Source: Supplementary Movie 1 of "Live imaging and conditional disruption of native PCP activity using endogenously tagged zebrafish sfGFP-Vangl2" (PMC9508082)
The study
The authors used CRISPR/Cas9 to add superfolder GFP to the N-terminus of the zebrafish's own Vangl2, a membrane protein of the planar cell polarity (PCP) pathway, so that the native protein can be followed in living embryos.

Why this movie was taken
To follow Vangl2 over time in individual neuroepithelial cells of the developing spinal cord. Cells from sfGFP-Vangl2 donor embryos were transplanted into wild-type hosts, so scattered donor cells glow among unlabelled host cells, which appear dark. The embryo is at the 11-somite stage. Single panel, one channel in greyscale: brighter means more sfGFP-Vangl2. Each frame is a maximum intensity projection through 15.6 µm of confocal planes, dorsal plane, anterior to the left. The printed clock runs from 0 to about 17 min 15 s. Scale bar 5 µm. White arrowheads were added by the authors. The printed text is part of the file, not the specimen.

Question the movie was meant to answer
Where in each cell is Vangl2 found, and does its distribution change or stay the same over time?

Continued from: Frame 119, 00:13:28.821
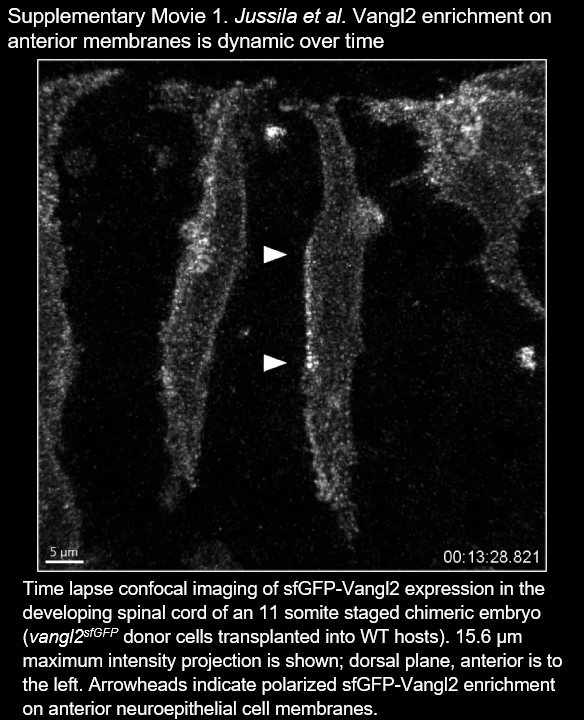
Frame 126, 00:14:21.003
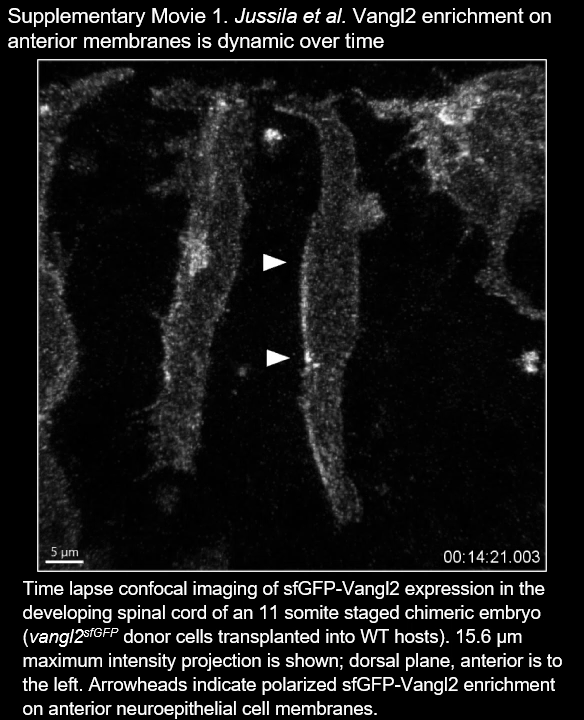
Vangl2 now forms a continuous anterior line along the arrowheaded cell's process as well as its body. By 13:37 the beaded anterior line has partly merged, and a separate spot lies just inside the bright spot at its neck end. By 14:21 the line is thinner and smoother, the two spots are replaced by one bright cluster with a short inward arm, and a weaker continuous line follows the anterior side of the slimmer process almost to its tip. The posterior face stays dim. The inner spot could be endocytosed or newly delivered Vangl2, or folded surface membrane; the projection cannot place it in depth.

The process has been brighter on its anterior side since 11:18, and the tip's small anterior bulge at 13:37 has smoothed away by 14:21, so the continuous line probably emerges as the process straightens, through further enrichment or an edge-on membrane. A trail also ran toward the tip in the first three minutes, before the tip began to bulge. The neck is therefore not a fixed polarity boundary.

The cell's basal end also extends a thin anterior process without strong Vangl2, while the anterior neighbour's tip grows fine anterior filopodia and the posterior donor cell becomes spiky.

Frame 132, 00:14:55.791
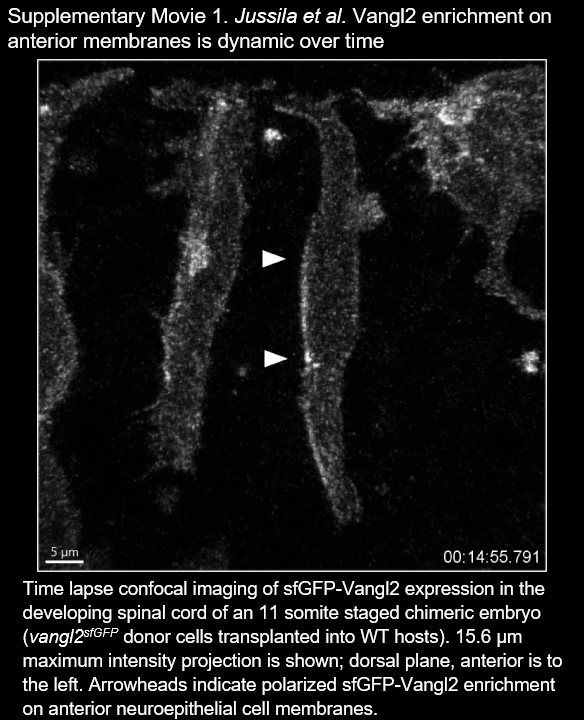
The arrowheaded cell shows no redistribution of Vangl2 over these 35 seconds, and this is no evidence of stable anchoring. The anterior line, the cluster with its inward arm, the basal process and even the background speckle are unchanged, so the same stack is still being shown.

The held stack does show that the anterior domain is bounded toward the basal end as well. Over about 17 µm from the basal end to the shoulder, Vangl2 is weak and similar on both faces, and the bright line begins only beyond it. PCP complexes probably accumulate mainly along the middle and midline-directed parts of the cell, perhaps where contact with neighbours favours them, although a membrane lying less edge-on would also look dimmer. The anterior donor neighbour likewise carries its brightest patch and puncta toward the anterior margin of its middle part, with a weaker posterior edge, which fits a direction shared between cells; its tip shows no such bias.

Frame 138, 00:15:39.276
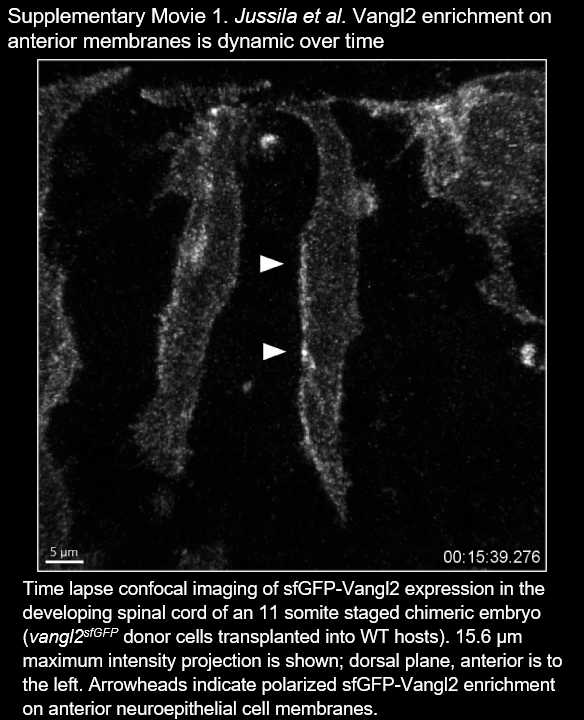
Vangl2 redistributes along the anterior face of the arrowheaded cell again, while the posterior face stays dim. The line sharpens up to the newly angular shoulder, and the cluster shrinks to a small spot, its inward arm now an oblique strand running toward the tip. Beyond it, the anterior line along the process is more beaded and is clearest in the half nearer the spot. The cluster's Vangl2 has probably spread along the face, though local turnover or membrane tilt could contribute.

This line spans two successive stacks while the process tip changes from blunt to pointed, and some anterior bias has been present there since 11:18, so polarity beyond the neck can outlast reshaping of the tip.

The round body against the posterior side shows a brighter outer rim, fitting a membrane-bound fragment. The anterior neighbour's patch elongates and dims as its tip broadens and a basal anterior flap forms; the posterior donor cell's spikes largely give way to a compact lobe. All this arrives by 15:04, then holds.

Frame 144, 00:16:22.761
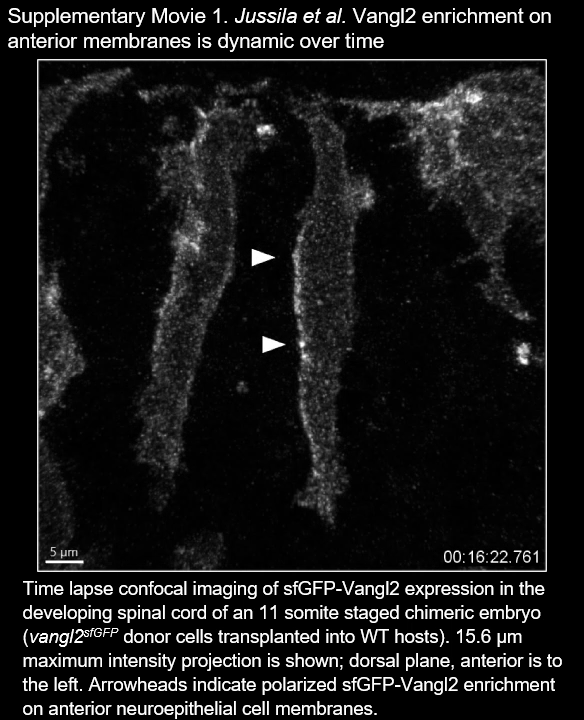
Vangl2 redistributes along the arrowheaded cell's anterior face without leaving it, and the posterior face stays dim. The line between the shoulder and the bright spot becomes more prominent as that membrane bows forward, and a faint beaded strand curves inward at its basal end. The oblique strand beyond the spot is lost, leaving a second small punctum beside it. Puncta may have slid along the face, although the new curvature alone could brighten the line and hide the strand in projection.

Anterior enrichment along the process remains, as in every stack since 11:18, even as the pointed tip becomes a splayed, ragged end with an anterior projection. Polarity there can therefore outlast repeated tip reshaping.

The round body stays attached to the posterior face with its outer rim still bright, although its outline is less regular. The anterior neighbour's elongated patch becomes branched, probably folded membrane, while a bright line forms along its basal anterior edge. All this arrives by 15:47, then holds.

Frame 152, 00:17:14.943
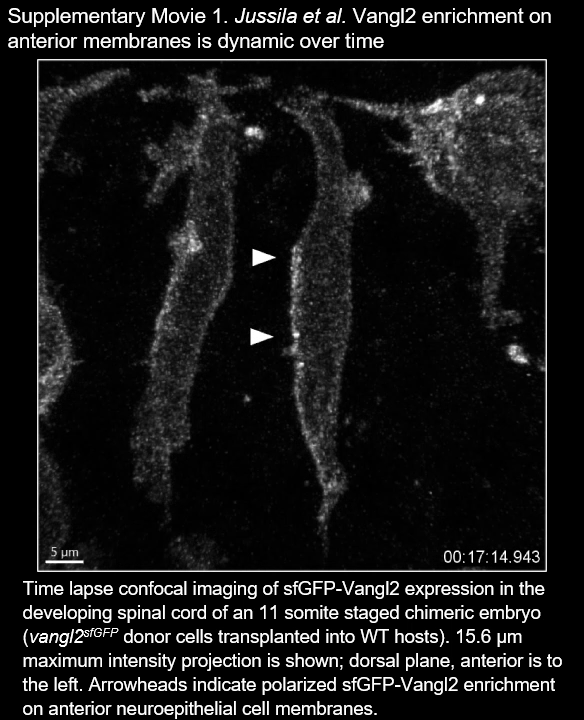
Vangl2 ends the movie still enriched on the anterior face of the arrowheaded cell, although its arrangement there changes twice more. By 16:31 the beaded line has merged into a smooth arc ending at one bright spot. By 17:14 that arc is broken again, rougher near a re-sharpened shoulder, and the spot region has separate puncta beside a small anterior projection. The posterior face stays dim. Puncta probably regroup inside a lasting domain, as before, though local turnover or membrane tilt remains possible. In the fly wing, Flamingo and Frizzled held in PCP puncta turn over slowly (PMC3094756), so movement or merging of existing puncta is a reasonable guess.

Weaker anterior enrichment still runs toward the tip while the splayed end narrows into a thin process with a small swelling at its base, so polarity again outlasts protrusive reshaping.

The round body remains attached to the posterior face, as it has throughout, without shifting Vangl2 to that side. The anterior neighbour's branched patch compacts by 16:31, and its basal flap narrows into a process that is longer by 17:14, when the posterior donor cell sends out fine anterior filopodia.

Across the movie, then, the side of enrichment is stable while its pattern is dynamic: along the middle of the cell the anterior face is brighter in every stack, typically about twofold.

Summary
Neuroepithelial cells of the neural primordium carry Vangl2 around their whole surface, and the arrowheaded cell clearly concentrates it on its anterior membrane. In other epithelia, Vangl2 on one face is coupled across the junction to Frizzled complexes on the opposing face. Those partners are not imaged here.

The arrowheaded cell is already polarized at 0:00, with a bright anterior cluster, a weaker streak and a trail toward the tip. The streak is nearly continuous by about 3:46 and beaded by 5:13. A row of puncta forms near the neck at 8:15. A faint strand projects there at 9:51, is a bright Vangl2-rich hook at 10:34 and is gone by 12:45. Anterior bias along the process beyond the neck, largely lost while the tip swells and ruffles, returns at 11:18, forms a continuous line by 14:21 and lasts to the end. At 17:14 the main line is broken again.

The posterior face stays dim throughout, while the tip repeatedly swells, ruffles and extends. Clusters probably regroup within a lasting anterior domain. New stacks appear only about every 45 s, so intermediate steps are unseen. Signal inside the donor cells falls by about a third, probably by bleaching or drift in depth, so the comparison of faces is safer than absolute brightness.

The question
Vangl2 is enriched on the anterior face of the arrowheaded cell in every distinct stack, typically about twofold along the middle of the cell, while its arrangement within that face keeps changing. A similar ratio, 1.8, was measured in zebrafish hindbrain progenitors with visible asymmetry (PMC4798406). The contrast between faces is clear at 0:00, 4:29, 8:59, 13:28 and 17:14. The changes are clearest from cluster (0:00) to streak (4:29), to a row near the neck (8:59), to even beads (13:28) and to a broken line (17:14).

The movie answers the question clearly for this cell over 17 minutes, but only partly for the tissue, because the other donor cells are weaker or incompletely in view. It does not show the mechanism: sliding, delivery, endocytosis and membrane tilt in the projection remain possible.

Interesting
Polarized Vangl2 occupies only part of the anterior face. It is weak over about 17 µm near the basal end, strong from the shoulder to the neck, and reaches along the process only before about 3:46 and after 11:18, when the process is not bulging anteriorly. At this stage, spinal cord cells interdigitate across the midline (PMC7774892), so the process may lie among cells of the other side, and a companion movie at 13 somites marks enrichment at anterior apical membranes. Host contacts may stabilise Vangl2 regionally. The pattern is clear but its cause is uncertain. Labelling host membranes and resolving single planes would test this.

The hook at 10:34 could be a Vangl2-rich filopodium or a retraction fibre left by an adhesion to a neighbour. In zebrafish facial motor neurons, Vangl2 is briefly enriched at the tips of filopodia that then retract (PMC4798406). I am fairly sure the hook is a protrusion, but unsure which kind. Imaging every few seconds with membrane and actin markers would separate them, and perturbing Vangl2 would show whether it matters.

The anterior donor neighbour is less strongly polarized: its middle is brighter anteriorly, but its tip is not. A bright round body lies inside its outline at 0:00, and a broader bright patch lies at its anterior margin by 13:28; whether one became the other is not shown. Different maturity, different contacts, trafficking or folded membrane could explain this, and depth overlap makes me unsure. Measuring anterior-to-posterior ratios in many cells, with endosome markers, would help.

